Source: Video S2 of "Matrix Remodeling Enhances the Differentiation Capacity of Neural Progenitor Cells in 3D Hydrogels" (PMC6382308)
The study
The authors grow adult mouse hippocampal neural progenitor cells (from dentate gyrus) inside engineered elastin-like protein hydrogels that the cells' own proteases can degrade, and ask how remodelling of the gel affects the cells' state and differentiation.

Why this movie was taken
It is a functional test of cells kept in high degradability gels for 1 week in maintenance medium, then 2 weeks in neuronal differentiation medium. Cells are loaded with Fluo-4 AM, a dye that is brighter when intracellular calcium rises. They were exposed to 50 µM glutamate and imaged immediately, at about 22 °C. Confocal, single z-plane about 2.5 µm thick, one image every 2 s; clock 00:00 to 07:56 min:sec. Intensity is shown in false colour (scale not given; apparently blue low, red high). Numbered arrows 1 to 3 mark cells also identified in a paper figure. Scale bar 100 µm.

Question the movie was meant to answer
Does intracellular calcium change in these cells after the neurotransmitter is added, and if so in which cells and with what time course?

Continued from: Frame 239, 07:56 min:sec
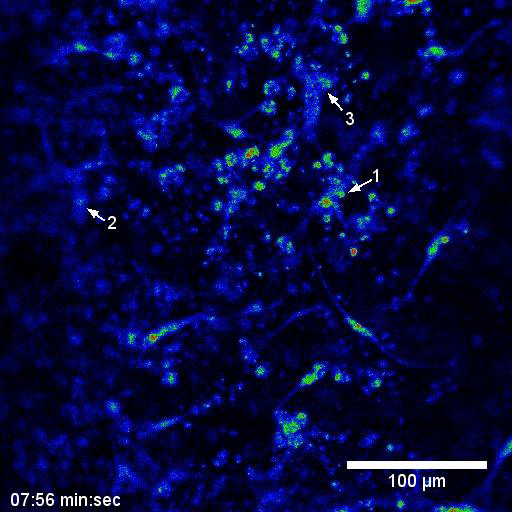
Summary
Cells descended from adult hippocampal progenitors hold cytosolic calcium low with pumps and exchangers. In such cells, glutamate receptors can raise it through membrane channels or ER release. Here the three numbered cells behave differently. Cell 2's soma jumped at 00:08, then fired again at 03:44, 06:00 and 07:10, with weaker rises near 02:30 and 04:56: a slow oscillation with a period near 70 s from 02:30 on. Its branch junction also fired, often alone (00:28, 01:36, 03:46, 05:30). Cell 3 made one transient, starting in its elongated part (01:04 to 01:06) and peaking in its compact part at 01:08 to 01:10. Cell 1 began with a local rise in one flank at about 03:30, became cell-wide at 04:34 to 04:44, and sent the signal along its branch at 2 to 2.5 µm/s. Most of it had recovered by about 06:30, but the part at the arrow kept about a quarter of its rise then and a tenth at the end; the persistent core is its original bright body. Several dim, unnumbered cells also fired. Most bright somata and round spots changed little, and no synchronous discharge appeared.

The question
Partly answered. Calcium does change after the presumed glutamate addition, in a minority of cells: cell 2 within seconds and then repeatedly, cell 3 at about a minute, and cell 1 locally from 03:30 and throughout from 04:34. Fluctuations shared by cells and empty gel are detection changes, but these responses are not shared by neighbours. The study's recording without neurotransmitter offers a partial control, in another field. It has no event as large as those of cells 1 and 3 or cell 2's first, but it does contain small transients in dim cells, one of them repeated four times about 40 s apart. Cell 2's later, smaller transients are therefore no larger than spontaneous activity can be. With no baseline before addition in the same field and no receptor blocker, the movie does not show that glutamate caused any single event. Neuronal identity is also unproven: slow oscillations of this kind occur in cultured astrocytes under mGluR5 stimulation (PMC10886878) and in both putative neurons and astrocytes of striatum (PMC3893197).

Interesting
1. Cell 1's calcium rise stays in one flank for about a minute, then crosses the soma in 10 s and reaches the body about 47 µm along its branch at 04:56, in order of distance. This is far too slow for electrical spread and fits ER release relayed by calcium or IP3. Confidence in the order is high, in the mechanism moderate. Blocking IP3 or ryanodine receptors, and gap junctions in case the far body is another cell, would test it.

2. Cell 2's soma and branch junction, about 15 µm apart, fire on separate schedules and coincide clearly only at 03:44 to 03:46. They may hold separate ER release sites, or be two overlapping cells. Confidence in the events is high, in one cell moderate. Fast volume imaging with a membrane label would decide.

3. The spindle-shaped cell about 110 µm from cell 2 loses Fluo-4 from the first frame, with a time constant near 100 s, while other spindle cells stay steady. It may be recovering from a rise before recording began. A bright cell in the untreated recording also fades from the start, more slowly, so glutamate is not required for such a fall. Confidence that the decline is specific to this cell is high, in its cause low. Recording before and through the addition, with a calcium-insensitive reference dye, would test it.

4. A dim, out-of-focus body at the end of cell 2's arm rises from 04:28 and stays raised for minutes. It lies more than 200 µm from cell 1 and starts just before cell 1's steep jump, so that jump did not cause it. A shared trigger or chance is possible. Confidence in the rise is high, in any link low. Repeated recordings with a gap-junction blocker would test it.

